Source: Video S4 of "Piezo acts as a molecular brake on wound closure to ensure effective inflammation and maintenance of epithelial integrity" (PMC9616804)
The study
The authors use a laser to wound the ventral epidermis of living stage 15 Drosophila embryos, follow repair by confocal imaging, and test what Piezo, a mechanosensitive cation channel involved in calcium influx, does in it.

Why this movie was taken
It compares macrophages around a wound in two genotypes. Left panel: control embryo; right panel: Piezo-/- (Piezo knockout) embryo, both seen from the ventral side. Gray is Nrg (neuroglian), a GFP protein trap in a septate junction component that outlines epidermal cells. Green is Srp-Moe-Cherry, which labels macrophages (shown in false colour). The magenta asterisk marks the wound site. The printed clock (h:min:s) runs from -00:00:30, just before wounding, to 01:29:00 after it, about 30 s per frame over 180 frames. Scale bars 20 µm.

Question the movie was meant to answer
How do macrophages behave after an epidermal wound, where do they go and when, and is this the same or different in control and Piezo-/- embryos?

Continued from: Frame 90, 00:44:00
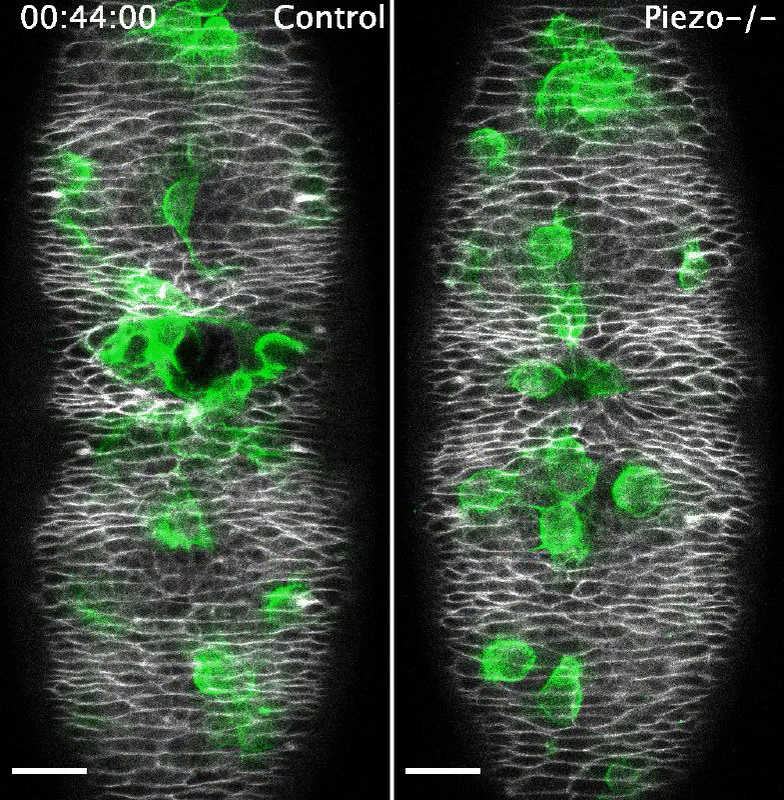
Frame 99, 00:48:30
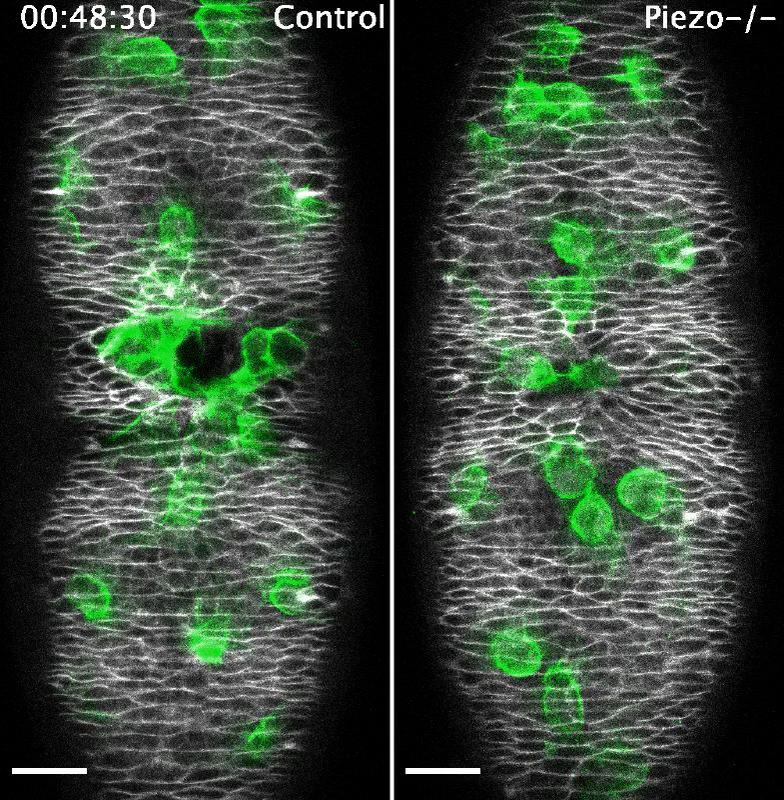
In Piezo-/-, macrophages on the closing wound now join instead of parting: the two lateral cells meet, and from about 00:46:30 a thin actin-rich bridge links them, brightest at the contact. They may share the last debris or be squeezed together as the epidermis draws in. Outside, crowding dominates. The fast posterior arrival shifts about 8 µm sideways, touches both midline and lateral neighbours, then tapers toward the midline cell; the lateral cell later separates, as in contact repulsion. The anterior midline cell meets the retreating wound macrophage but stays, while a large anterior sheet breaks into several spiky cells.

In the control, inward migration persists. The anterior cell that only probed before retracts its long process and follows about 7 µm, becoming compact. Posteriorly, the nearest cell elongates about 6 µm forward and another advances about 8 µm. The hook closes into two actin-rimmed compartments, reviving the phagosome reading I had discounted. The bare gap barely shrinks.

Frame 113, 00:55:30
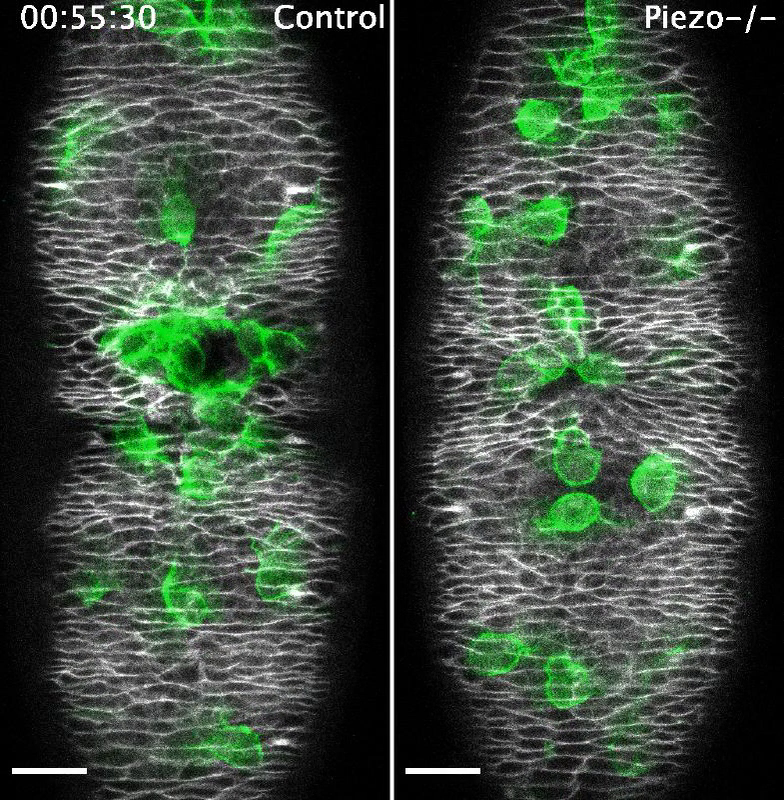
Macrophages are still being drawn in from a distance in the control, while contact and separation dominate in Piezo-/-. In the control, the rear midline macrophage advances about 11 µm, briefly touching a lateral neighbour that also shifts woundward, before they part. An anterior-lateral cell stretches obliquely toward the wound, while the anterior midline cell keeps a woundward process without advancing. Wound macrophages extend a curved lamella across part of the gap, narrowing it to roughly 12 µm with little Nrg advance. Both corner compartments persist but shrink, keeping phagosomes possible.

In Piezo-/-, the anterior midline macrophage briefly links to the wound macrophage, then retreats about 12 µm by 00:52:00, as in contact repulsion; it later drifts partly back and sideways toward another cell. Its former partner elongates woundward by about 5 µm, around dark vacuole-like spaces, perhaps engulfed debris. This reverses its earlier departure. The lateral pair's bridge pulls into a persistent V, probably as the epidermis draws in. Behind them, the touching posterior pair separates only in the last minute, so contact can outlast several minutes before repulsion.

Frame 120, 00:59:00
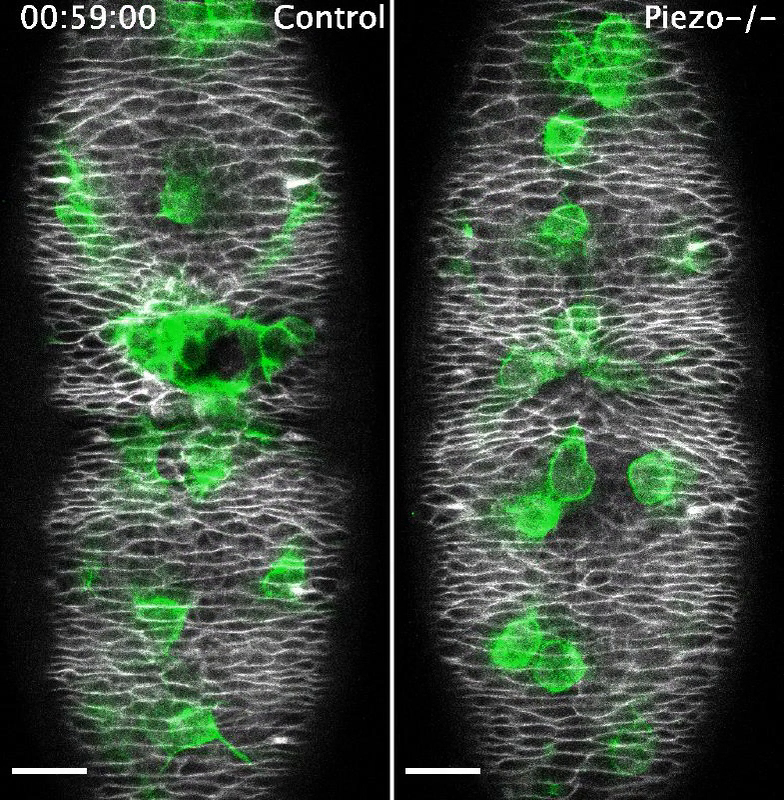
Macrophages in Piezo-/- keep contacting each other as the epidermis draws over the wound. The posterior midline cell narrows into a teardrop pointing woundward, while its former partner moves about 11 µm sideways, links to it by a thin process around 00:57:30, then touches it again. The rearmost pair also joins, so last interval's separation was brief and repulsion cannot explain all these encounters. The anterior midline cell parts from its lateral neighbour, which shrinks to a spot, perhaps leaving focus, and another anterior cell moves about 8 µm woundward. The wound macrophages blur beneath sharper Nrg outlines, probably as epidermis covers them.

In the control, one anterior-lateral macrophage stretches at least 10 µm woundward, but the anterior midline cell loses its process and shifts back about 5 µm. A posterior midline cell also turns away. The wound sheet broadens, and its corner compartments enlarge outward, so their earlier shrinkage was not phagosome maturation. Recruitment is thus mixed here too, with the gap persisting.

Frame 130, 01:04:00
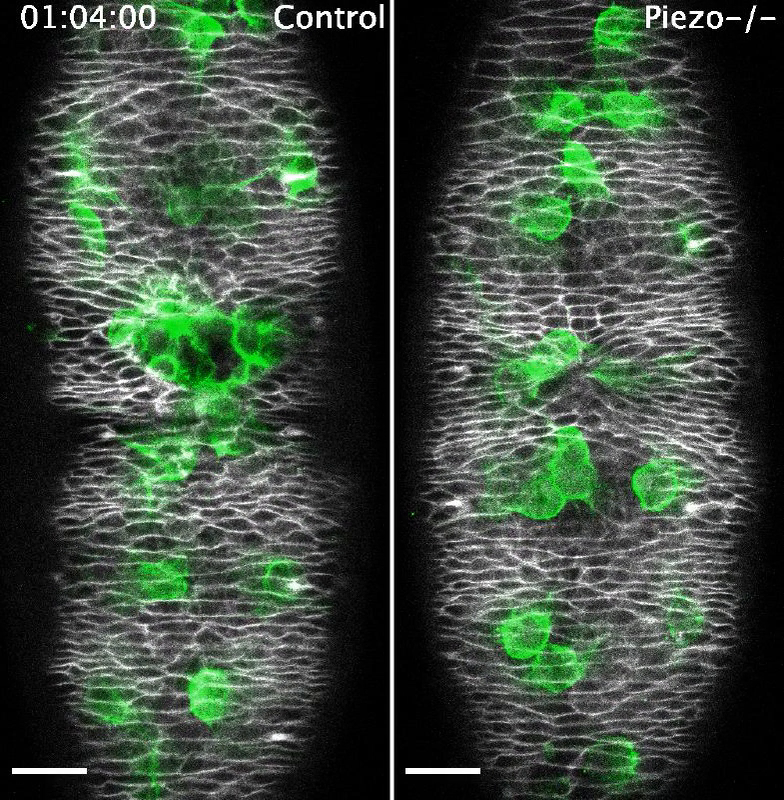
Macrophages in both embryos are again advancing from a distance while others hold or turn aside, so migration capacity has not run out after an hour. In the control, the posterior midline macrophage that had turned away reverses and moves about 10 µm woundward; the rear one pulls in its long trailing process by 01:01:30 and travels about 10 µm, becoming compact. Epidermal landmarks barely shift, so this is crawling. Anteriorly, one lateral macrophage loses its woundward stretch and rounds up, linked by a thin process toward the fading midline cell. The wound sheet fills with rounded, actin-rimmed compartments, perhaps phagosomes, and narrows the gap to roughly 8 µm.

In Piezo-/-, an anterior cluster breaks up: two macrophages advance about 12-14 µm, briefly linking sideways, and a third about 9 µm. The anterior midline cell moves aside. The anterior wound macrophage shifts about 10 µm posteriorly and joins one lateral cell as Nrg outlines sharpen where it lay, so epidermis probably now covers that site. Both posterior pairs stay in contact, further weakening repulsion as a general rule.

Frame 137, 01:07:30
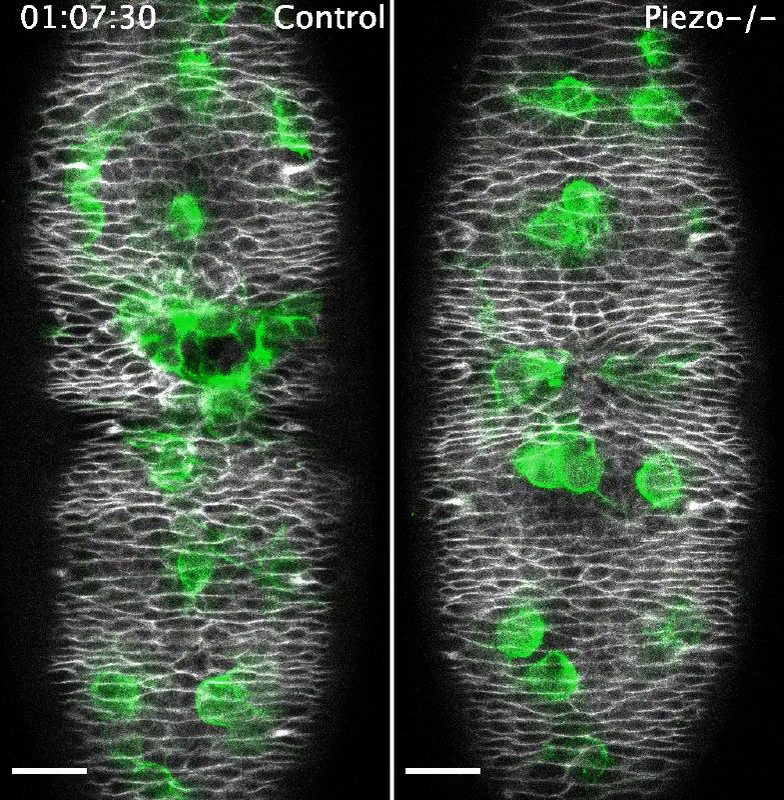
Macrophages still move toward both wounds, but in Piezo-/- they meet and stay together while the epidermis has almost sealed the hole. The mutant's anterior midline macrophage crawls about 8 µm woundward, touches its neighbour by about 01:05:00 and remains attached as that neighbour turns ragged and shifts toward the midline. Contact therefore again fails to repel. Farther anterior, macrophages separate sideways. Behind the wound, the teardrop rounds up as its partner draws forward alongside it. Nrg outlines now meet almost at a point, and the joined wound macrophages withdraw sideways into one mass, consistent with losing open space.

In the control, the blurred anterior midline macrophage compacts and shifts woundward, probably also returning to focus. Another behind it advances about 10 µm, while a lateral cell loses its linking process and retreats about 13 µm. The wound sheet's covering lamellae thin and pull back a little, reopening the bare centre from about 8 to 10 µm, so part of the previous narrowing was a reversible macrophage cover, and several compartments were probably not phagosomes. The epidermal margin meanwhile keeps drawing in, to about a third of the largest wound area.

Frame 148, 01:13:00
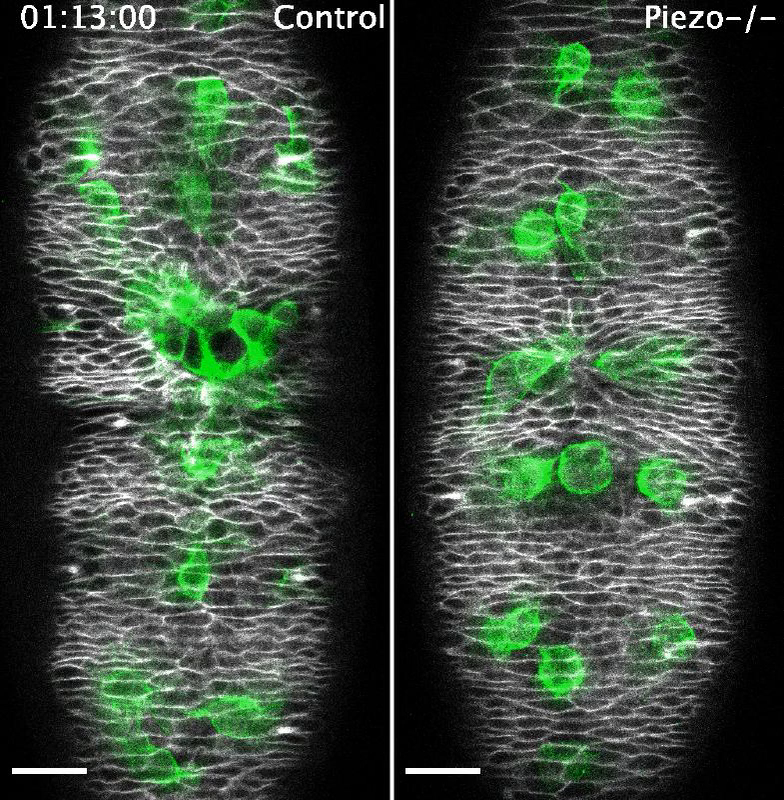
Macrophages in Piezo-/- now loosen their contacts and stop converging as the hole narrows to a point, while those in the control still line an open gap within a wound that is itself shrinking, to about a quarter of its largest area. Without Piezo, the anterior midline pair resolves into two compact cells lying side by side, one trailing a thin process about 12 µm woundward without following it. Behind the wound, the touching pair draws apart until only a narrow contact remains. The rearmost pair separates too, after one cell briefly probes woundward. Contact may thus delay separation rather than prevent it, or the cue may be weakening. At the closure point, the lateral macrophages flatten into opposing wedges beneath converging Nrg outlines, probably moulded by the epidermis.

In the control, an actin-rich strand divides the gap by 01:08:30, and the main opening then rounds up to about 10 µm. The sheet's lateral corner keeps its spikes, then contracts about 6 µm in the last minute. A lateral and an anterior midline macrophage move several micrometres woundward, while the cell ahead of the latter blurs and drifts back, so recruitment remains uneven.

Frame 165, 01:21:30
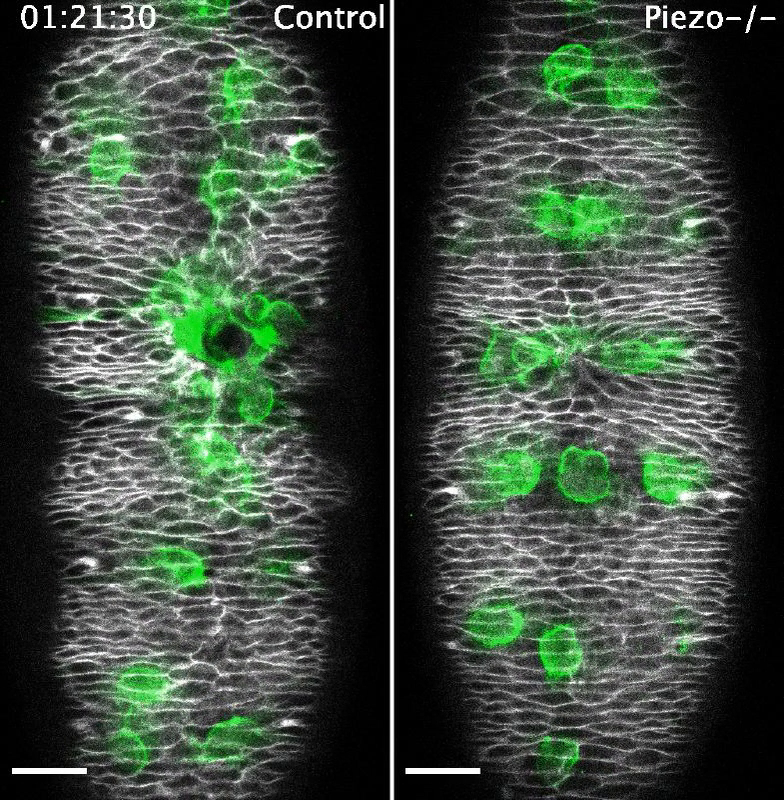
Macrophages line a wound that is still closing in the control, while in Piezo-/- they remain beside an epidermis that looks almost sealed, and little directed recruitment continues in either. In the control, the smaller openings beside the main gap fill with dense Srp-Moe-Cherry by about 01:17:30, leaving one hole about 10 µm across. Macrophages probably spread over or sealed these spaces, while the Nrg margin draws in around them and cuts the wound by a further quarter to a third. Just behind the wound, a blurred macrophage sharpens into a rounded cell, perhaps by returning to focus. An anterior-lateral macrophage meanwhile retreats about 10-12 µm, and a posterior midline cell turns sideways.

In Piezo-/-, the anterior midline macrophage withdraws its woundward process, and the pair restores broad contact, so its earlier loosening was temporary. A more anterior pair also touches by 01:20:00. Behind the wound, the formerly touching pair separates fully by about 01:14:30, then three macrophages stay nearly in place. The wound wedges persist, one losing its outer tail, suggesting that macrophages linger after closure rather than leaving immediately.

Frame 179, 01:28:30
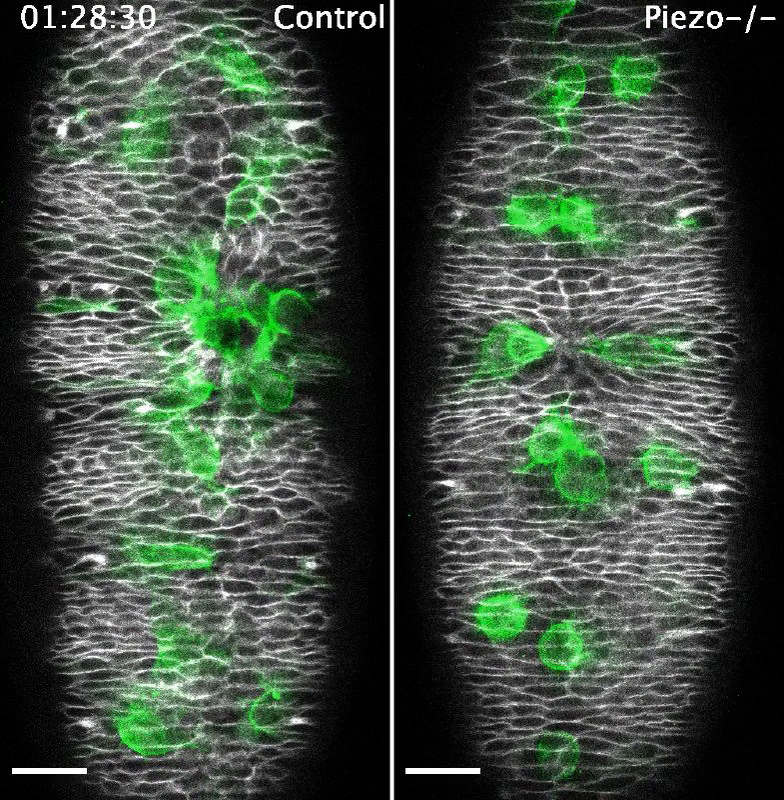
Macrophages still patrol and respond near the end of the movie in both embryos. In Piezo-/-, the posterior-lateral macrophage crawls about 13-15 µm toward the midline and wound, touches the midline cell by about 01:25:00, stays attached and extends short processes woundward. Directed movement thus persists beside an almost sealed epidermis, perhaps toward residual signal, although patrolling could also explain it. Farther anterior, a touching pair separates, while the pair nearer the wound stays joined. One wound wedge draws into a compact cell tapering to the closure point, suggesting that puckering epidermis or persistent adhesion holds it there.

In the control, the epidermis itself roughly halves what was left of the wound, so the Nrg margin now encloses only about a tenth of its largest area. Inside it, macrophages spread a thin sheet over part of the gap in the last minute, leaving only a small dark space; an earlier cover partly reopened, so the sheet need not last. An anterior macrophage briefly reaches the wound with a thin process, then withdraws it. A posterior one advances about 14 µm while blurring.

Recruitment and prolonged residence therefore occur without Piezo; differing closure and one embryo per genotype limit subtler comparisons.

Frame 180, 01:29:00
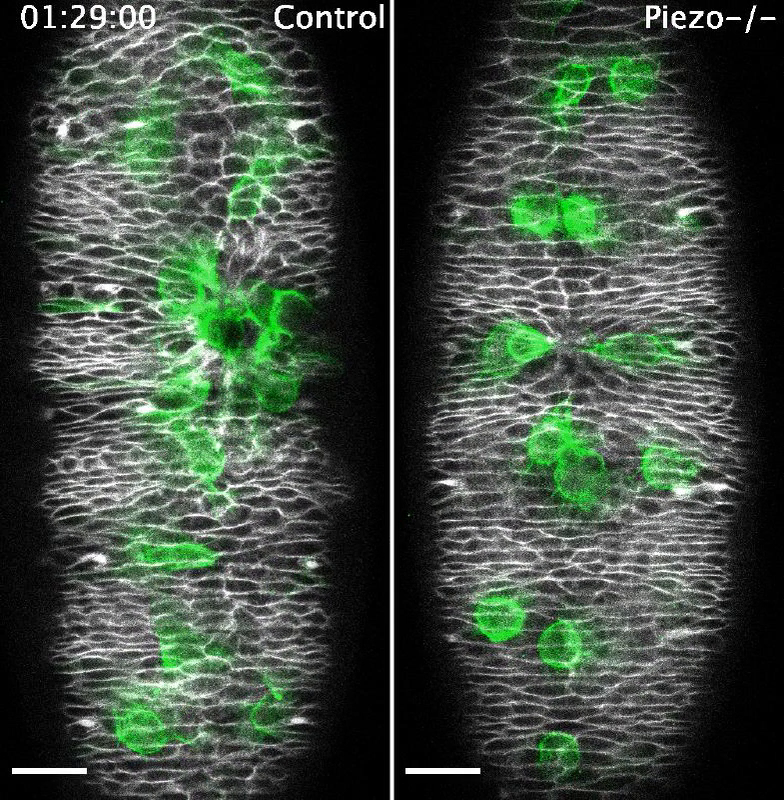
Macrophages stay at both wounds through this last half minute, with no net movement toward or away from them. In the control, the wound macrophages keep their thin sheet and the small dark space within it, while Nrg outlines do not visibly advance over so short a time. The rounded cell just behind them blurs, probably through a slight focus change. In Piezo-/-, the two wedges still taper to the nearly sealed point, and the posterior-lateral macrophage remains attached to the midline cell.

Local reshaping continues away from the wounds. The mutant's anterior pair rounds into two cells with a narrow cleft between them, like their earlier temporary loosening. The control's rearmost macrophage gathers from a broad, flat shape into a compact body with a thin sideways process, probably by retracting its lamella.

Macrophages without Piezo therefore arrive within minutes, as in the control, and some stay about 90 minutes, so Piezo is not essential for recruitment. Their response was smaller, however: macrophages covered at most about 620 µm² at the mutant wound against 950 µm² in the control. Fewer macrophages in view at the start and faster closure could account for some of that, and one embryo per genotype cannot settle it.

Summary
The stage 15 epidermis is a barrier over a space patrolled by macrophages. In other work, wounding it raises calcium, which drives hydrogen peroxide production and draws macrophages in (PMC3629559). Here, the laser erased the Nrg outlines by 00:00:00. The gaps widened until about 00:06:00, probably by recoil, and had stabilised by 00:10:00. A macrophage caught at each wound faded in place within about three minutes and was probably destroyed; neighbours began approaching by 00:06:00. About five bordered each damaged zone by 00:14:30.

Macrophages crawled at roughly 2-5 µm/min, often reversing, so arrival was piecemeal and mixed with dispersal. In the control, they spread into a sheet from about 00:19:00, ringed the bare centre by 00:31:30 and kept covering 800-950 µm² at the wound until about 01:05:00. In Piezo-/-, compact macrophages covered about 620 µm² at most (00:17:00), then less as the wound closed. Both epidermal wounds closed: the mutant's halved by about 00:24:00 and was nearly sealed by 01:07:30, while the control's halved at about 00:43:00-00:48:00 and was down to about a tenth at 01:29:00. Macrophages remained at or beside both sites at the end, probably clearing debris, though no engulfment was clearly seen.

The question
Partly answered. Timing and direction are alike: macrophages in both embryos approach by 00:06:00, gather by 00:14:30-00:19:00 and remain at 01:29:00, with distant cells still advancing intermittently (00:40:30, 01:04:00). Piezo is therefore not essential for recruitment or crawling. The size of the response differs: the macrophage-covered area at the wound peaks about 1.5 times higher in the control (00:22:30 against 00:17:00) and stays high, whereas mutant cells stay compact and are moulded into wedges as the epidermis closes. A weaker response would fit a contribution of Piezo to the calcium signal, since damping calcium by other means left 55-72% of the usual macrophages at wounds (PMC3629559). But area mixes cell number with spreading, the control began with about 30% more macrophage signal in view, and the mutant wound shrank faster. One embryo per genotype and no nuclear label leave a difference in number unresolved.

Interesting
1. The epidermis closes about twice as fast in Piezo-/- (half-closed near 00:24:00 against 00:43:00-00:48:00), although the wounds had roughly similar maximum sizes. Losing Piezo might free the epidermis to close faster, and a companion movie of Piezo RNAi also shows faster closure than its control. The contrast is clear, the cause uncertain. Test: close many size-matched wounds, with epidermis-only Piezo knockdown and rescue.

2. The control's macrophage sheet narrows the bare centre ahead of the epidermis (00:55:30, 01:04:00), reopens it slightly (01:07:30) and covers part of it again (01:28:30), around actin-rimmed compartments. It might act as a temporary seal, obstruct closure, or simply spread over debris. The covering is fairly certain, its function a guess. Test: ablate macrophages and measure closure; image debris and phagosome markers in three dimensions.

3. Macrophages in both embryos can stay touching for many minutes: the control's anterior pair from about 00:03:00 to 00:36:00, the mutant's pairs around 00:59:00-01:13:00. In other work, embryonic macrophages that collide front to front separate within minutes, but not after touching a static cell or a cell's rear (PMC4398973). The wound cue might override repulsion, or these cells may simply not meet front to front; a Piezo effect is not supported here. Test: track collisions and their geometry, with and without wounds, in both genotypes.

